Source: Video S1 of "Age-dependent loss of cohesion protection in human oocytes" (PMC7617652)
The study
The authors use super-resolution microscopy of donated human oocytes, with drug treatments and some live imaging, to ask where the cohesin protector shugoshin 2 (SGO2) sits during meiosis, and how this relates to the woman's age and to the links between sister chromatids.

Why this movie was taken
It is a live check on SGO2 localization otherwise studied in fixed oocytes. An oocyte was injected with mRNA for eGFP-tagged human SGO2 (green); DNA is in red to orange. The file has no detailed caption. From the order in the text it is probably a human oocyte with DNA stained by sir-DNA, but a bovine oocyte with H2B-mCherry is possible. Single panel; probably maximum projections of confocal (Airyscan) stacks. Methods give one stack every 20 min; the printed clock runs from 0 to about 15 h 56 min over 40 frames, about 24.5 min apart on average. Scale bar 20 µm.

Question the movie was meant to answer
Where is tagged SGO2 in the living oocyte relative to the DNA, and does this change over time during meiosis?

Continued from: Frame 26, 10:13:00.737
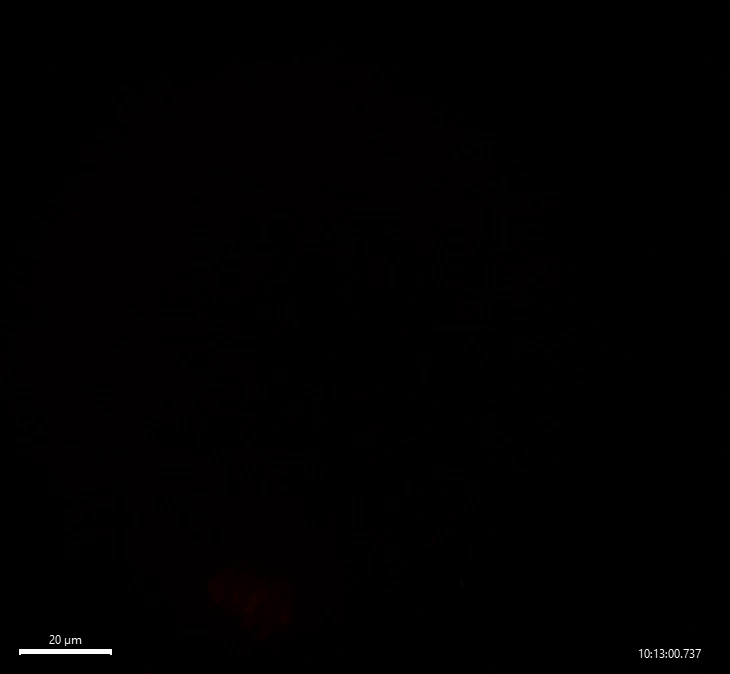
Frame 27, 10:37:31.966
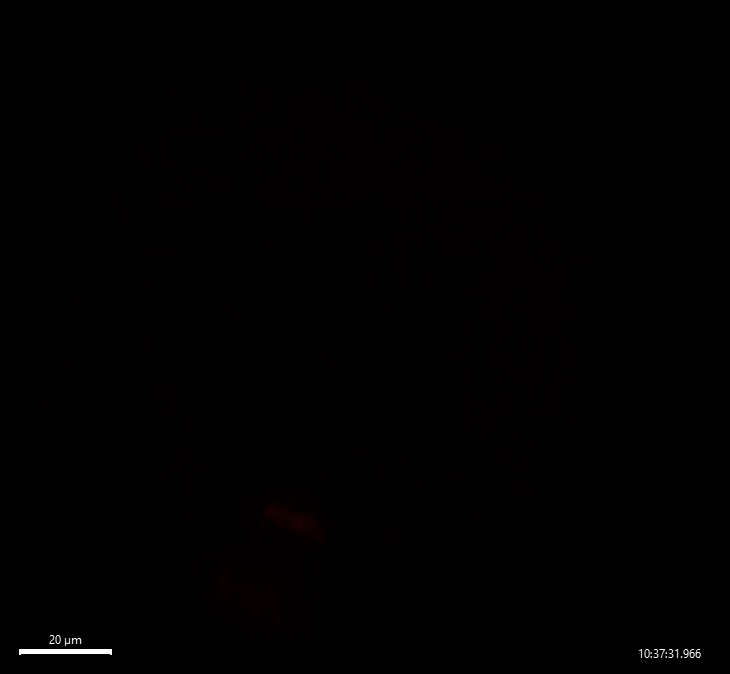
The oocyte may be entering anaphase I, but this frame does not establish it. Two DNA masses now lie about 18 µm apart, roughly perpendicular to the old plate, as they would if separase had cut arm cohesin and the spindle were pulling homologues to opposite poles. The inner mass is a compact bar, about 14 by 5 µm, with a short projection that could be lagging arms.

The cortical mass does not behave like a departing set. It lies within about 1 µm of the plate's last position and keeps the plate's width of about 19 µm and its slant, whereas a set bound for a polar body should have moved outward. It is also much dimmer than the inner mass. The whole spindle could be sliding inward as homologues part, or the two masses could be a plate recorded at two positions while the oocyte moved. No DNA bridge or constriction is visible, though faint ones could be missed.

SGO2 is undetectable on both masses. Fluorescence remains very low, so this cannot distinguish loss at anaphase from poor detection, or show whether centromeric cohesin survives.

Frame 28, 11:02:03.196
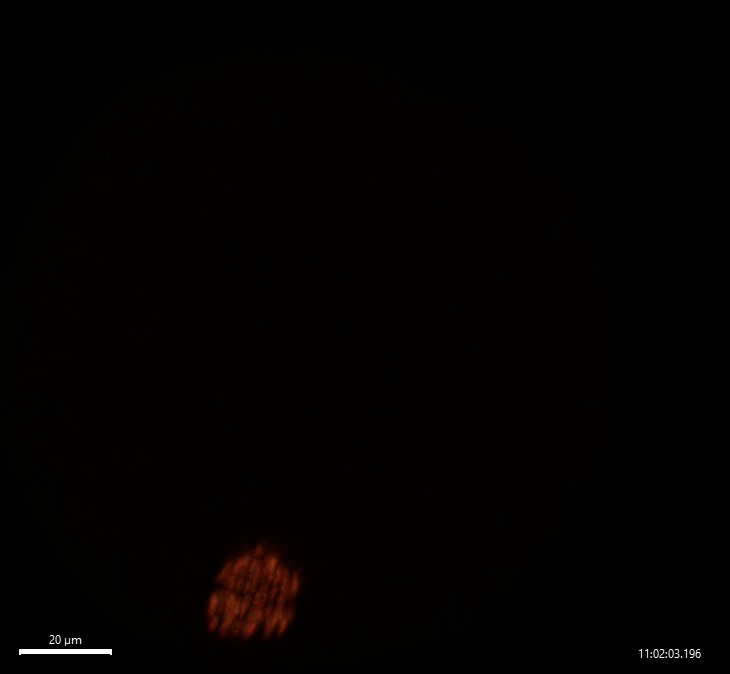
The oocyte appears to be in early anaphase I, with its homologues only just parting. Two tiers of rods, each about 8–10 µm deep, now lie end to end along the spindle axis in one array about 20 µm across. A thin, broken seam crosses it at right angles to the rods. Earlier clefts ran between neighbouring rods, but this one lies where paired homologues should split once separase cuts arm cohesin. The splayed poleward ends fit microtubule pull, while trailing arms still touch or overlap.

The tiers' centres are only about 10 µm apart, closer than the two masses at 10:37. Fully separated sets are unlikely to return to such close, ordered register, and the cortical mass at 10:37 still resembled the plate. The 10:37 image is therefore a poor marker of anaphase onset; it may be out of sequence or otherwise misleading, though I cannot prove it.

SGO2 cannot be distinguished among the rods or at the seam: the eGFP-channel signal does not exceed what the DNA stain contributes. The cytoplasmic eGFP signal is also weak here, so this does not show that SGO2 has left chromatin as homologues part.

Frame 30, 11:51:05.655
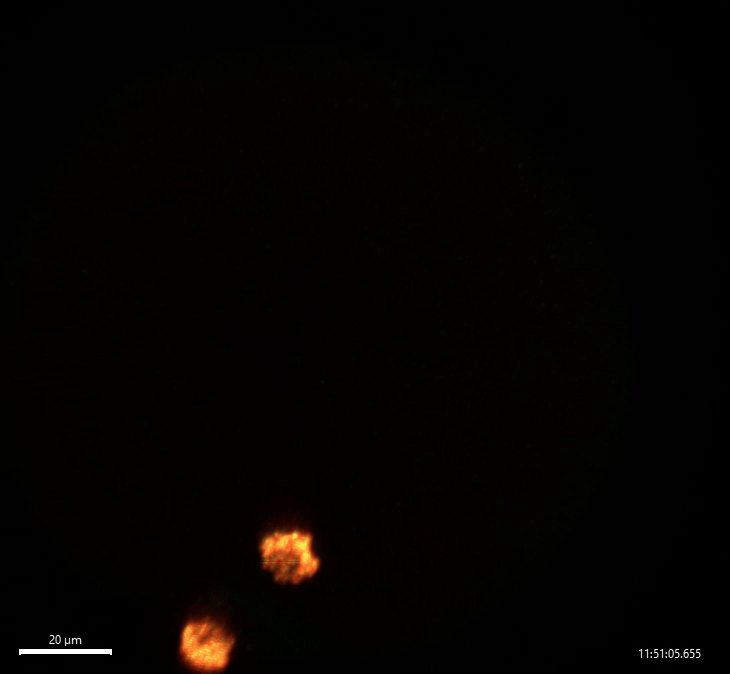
The oocyte has completed most of anaphase I, pulling its homologues into two sets and beginning to pinch one off. They separate quickly, from tiers about 10 µm apart to some 27 µm by 11:26, then hold that distance. At 11:26 the cortical set trails arms and a lagging fragment about 8–9 µm behind it. By 11:51 the fragment is no longer separate, so it has probably caught up, though overlap could hide it.

Each set now forms a rounded cluster about 12 µm across. The axis between them has swung roughly 25°, so the spindle has probably rotated or been pushed as the cortex deforms. The oocyte's edge now folds inward on one side between the two sets, leaving the cortical set outside the main outline beside a patch of cytoplasm with weak eGFP-channel signal. This fits polar body extrusion, with the fold as one side of the furrow; whether it has closed cannot be seen.

Brighter DNA may reflect compaction or imaging recovery. No SGO2 foci stand out in either set, where much of the DNA is saturated, so neither retention nor loss can be established; the cross-lines in the inner set are probably scanning artefacts.

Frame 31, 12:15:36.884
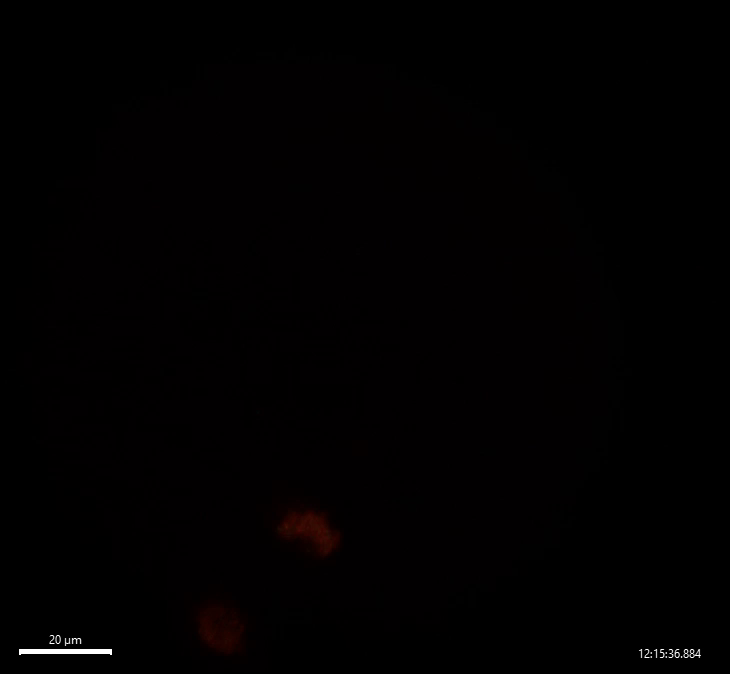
The oocyte is holding its two homologue sets apart in late anaphase or telophase I. Their centres remain about 27–28 µm apart and the axis between them keeps its angle, so both the fast separation and the earlier rotation have largely stopped. Both sets shift together by about 5–7 µm toward the oocyte interior, which fits movement of the whole oocyte or spindle better than one set travelling. Polar body formation probably continues around the cortical set, but the inward fold seen at 11:51 is too dim to follow here.

The inner set now appears as a crescent about 14 µm long and 5–6 µm thick, concave toward its partner. It may be a plate turned edge-on, with outer chromosomes trailing. However, the previous cluster was brightest along this same rim, so its dimmer part may simply have gone undetected. Decondensation cannot be judged.

SGO2 is not detectable above the DNA. With both signals dim, this does not show that centromeric protection was lost after homologues parted.

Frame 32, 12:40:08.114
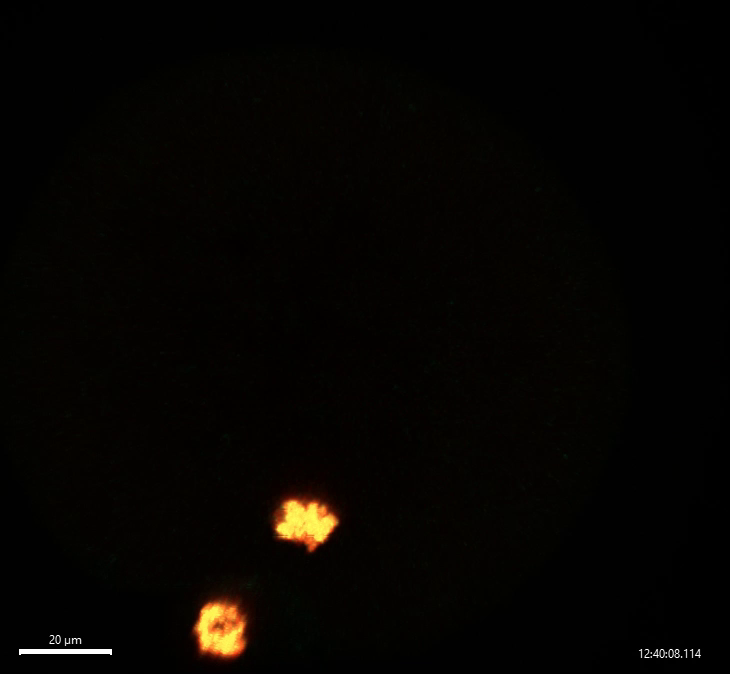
The oocyte keeps its two homologue sets apart in telophase I, and their chromosomes remain condensed. With DNA signal recovered, both sets show short rod-like lobes and neither has a smooth nuclear outline. This suits the known direct passage from meiosis I to II without an interphase nucleus. Their centres stay about 28–30 µm apart on nearly the same axis, so segregation is essentially finished.

The oocyte's edge again folds inward between the sets, so the cortical set lies in a first polar body bulging from the main outline, though closure of the neck cannot be seen. That set is a ring about 12 µm across with a dim centre about 3 µm wide. Chromosomes probably lie around the spindle pole and are viewed partly end-on, so this set may have tilted as the polar body formed. The inner set is about 13 by 11 µm, with a 2–3 µm projection toward its partner, perhaps a trailing arm. The earlier crescent was therefore probably incomplete detection of this cluster, not an edge-on plate.

No separate SGO2 foci can be distinguished within the very bright DNA, so the state of centromeric protection remains unknown.

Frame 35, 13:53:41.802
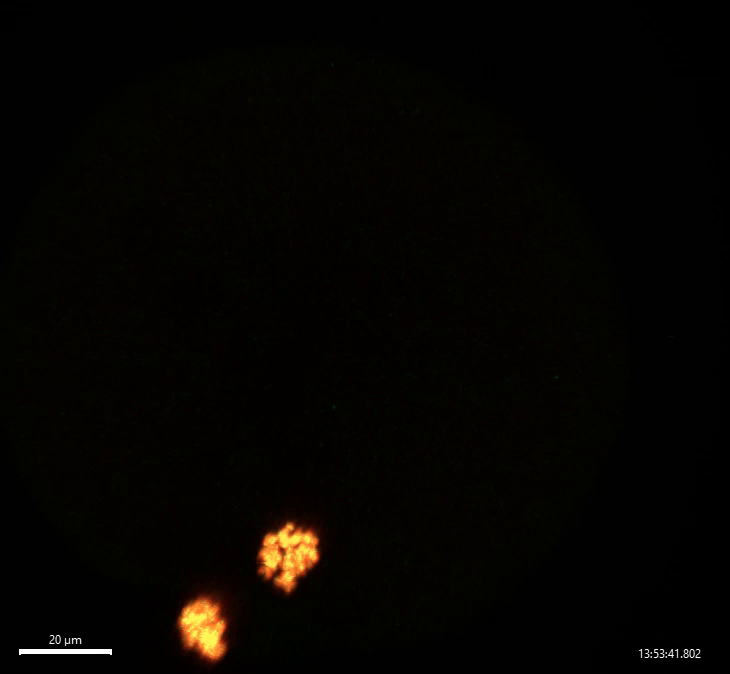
The oocyte is probably passing from telophase I into prometaphase II, reorganizing the chromosomes it keeps without forming a nucleus. Until 13:29 the inner set stays compact, drawing in its trailing projection and becoming a wedge that narrows toward its partner. By 13:53 it has loosened into a cluster about 13–14 µm across, with separate lobes 2–3 µm wide and dim gaps between them. The gaps partly reflect weaker DNA signal, and the set may be tilted, but its broader outline suggests real spreading. Disassembly of the anaphase spindle and assembly of a new one would release chromosomes in this way.

In the same last step the inner set moves about 6 µm, largely toward the cortex, and the gap between set centres falls from about 28 to 24 µm. The polar body-bound set changes from a ring to an oblong, probably by tilting.

The lobes may be sister pairs still held by centromeric cohesin, but they cannot be counted, and SGO2 still cannot be separated from DNA.

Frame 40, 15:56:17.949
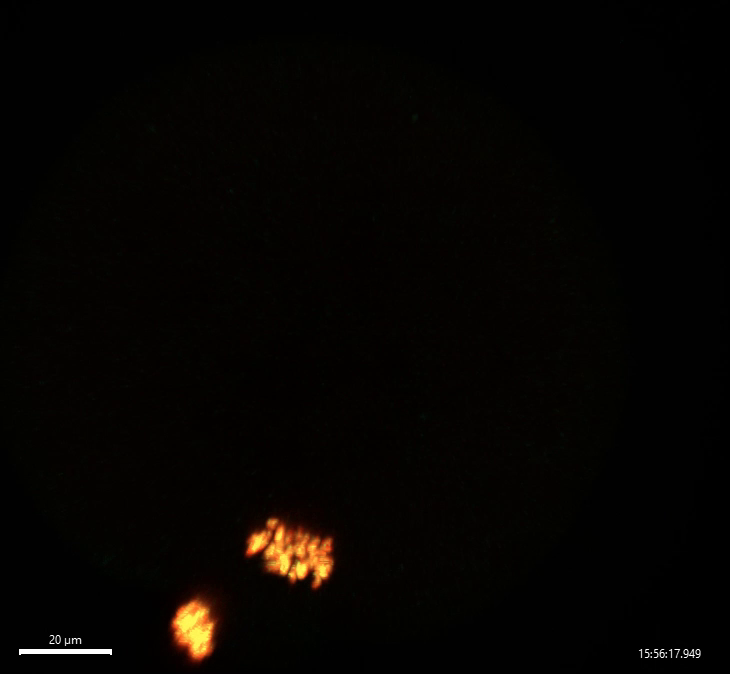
The oocyte has built a metaphase II-like arrangement, supporting my reading of the spreading at 13:53 as prometaphase II. Its retained chromosomes first scatter, from about 13–15 to 19–23 µm across by 14:42, around a dim centre. They then gather into an oblique band about 19 µm long and 10–11 µm deep, with many rods side by side across it. A new spindle probably pushes chromosomes outward, then aligns sister pairs as opposing microtubules attach. An interior-side outlier at 15:07–15:31 has rejoined by 15:56, but one end group remains partly set apart, so alignment is incomplete.

The polar body-bound set stays an unresolved clump, suggesting that it builds no comparably organized spindle.

No second split occurs, which fits sister pairs still joined by centromeric cohesin and the known metaphase II arrest awaiting fertilization. From 15:07, weak eGFP-SGO2 signal lies on and between some retained lobes, covering about 9% of the unsaturated chromosome area against under 2% in the polar body set. It is far weaker than the meiosis I peak at 3:16–4:05, and the polar body set is blurred, so the contrast is tentative. In mouse oocytes Sgo2 leaves pericentromeres at meiosis I exit and returns by metaphase II (PMC12436617); placement between sisters is not resolved here.

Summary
Meiosis I must part homologues while keeping sister chromatids joined. In other work, SGO2 recruits PP2A to keep centromeric cohesin uncleavable by separase. This oocyte's condensed chromosomes become readable at 0:49, in a main mass and a smaller cluster. The two touch or overlap, separate clearly at 3:40 and merge by 4:05, as expected of prolonged prometaphase. By 6:07–6:32 the rods, probably paired homologues, form a band near the cortex. This metaphase-like state lasts hours, with uneven alignment and long, apparently stretched pairs at 9:48. A dim frame at 10:37 shows two masses, but the cortical one still resembles the plate and the next frame contradicts full separation, so I do not use it for timing. At 11:02 a seam crosses the array as homologues begin to part, and by 11:26 the sets are about 27 µm apart. By 11:51 the oocyte's edge folds inward between them, leaving the cortical set in a forming polar body. No interphase nucleus forms. The inner set spreads from 13:53 and is a metaphase II-like band by 15:56, while the polar body set stays clumped.

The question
Partly. Tagged SGO2 goes from no clear chromosomal enrichment (0:00–0:49) to foci on the chromosomes from 1:13–1:38, strongest at 3:16–4:05, with dim cytoplasm. It then fades: eGFP signal beyond the DNA stain's own contribution covers about 25% of the chromosome area at 3:16–3:40, 14% at 4:54, 7% at 6:32 and 4% at 9:48. The frames at 4:54, 6:32 and 9:48 have bright DNA and cytoplasm, so this decline is not a general imaging dip, but release, redistribution and photobleaching cannot be separated. SGO2 is not detectable from 10:13 through anaphase I; much of that period is dim and telophase DNA is saturated, so complete loss is not shown. From 15:07 weak signal lies on the retained chromosomes (about 9%), more than on the polar body set (under 2%), which would fit the loss at meiosis I exit and return by metaphase II known in mouse oocytes (PMC12436617). Without a centromere marker, neither centromeric nor between-sister placement is shown. Disappearances at 6:56, 7:45, 8:34 and 10:13 coincide with DNA dimming and are not evidence of release.

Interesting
1. Anaphase follows uneven alignment. An end group protrudes from 7:21 to 9:48, and a fragment lags at 11:26. Human oocytes are known to enter anaphase with misaligned chromosomes without major delay (PMC4755749), but this may be one stretched pair. Confidence is low to moderate that the two are linked. Test: track kinetochores and microtubules every few minutes, then count chromosomes in egg and polar body.

2. The two sets diverge after sharing one anaphase. The retained set scatters around a dim centre and realigns within about two hours (13:53–15:56), regaining weak SGO2 signal, while its partner stays clumped. The polar body may lack spindle-building factors or space. The difference in arrangement is fairly clear, its cause speculative, and the SGO2 contrast tentative because the polar body set is blurred. Test: image tubulin, kinetochores, SGO2 and membrane in both.

3. The axis between the sets swings about 25° from 11:26 to 11:51, as the oocyte's edge folds inward beside the cortical set. It holds until 13:29, then turns about 10° more by 13:53. Cortical contraction during polar body formation might turn the spindle. Confidence is moderate for rotation, low for cause; oocyte rolling could contribute. Test: label actin, membrane and tubulin, with fiducial beads and actomyosin inhibition.

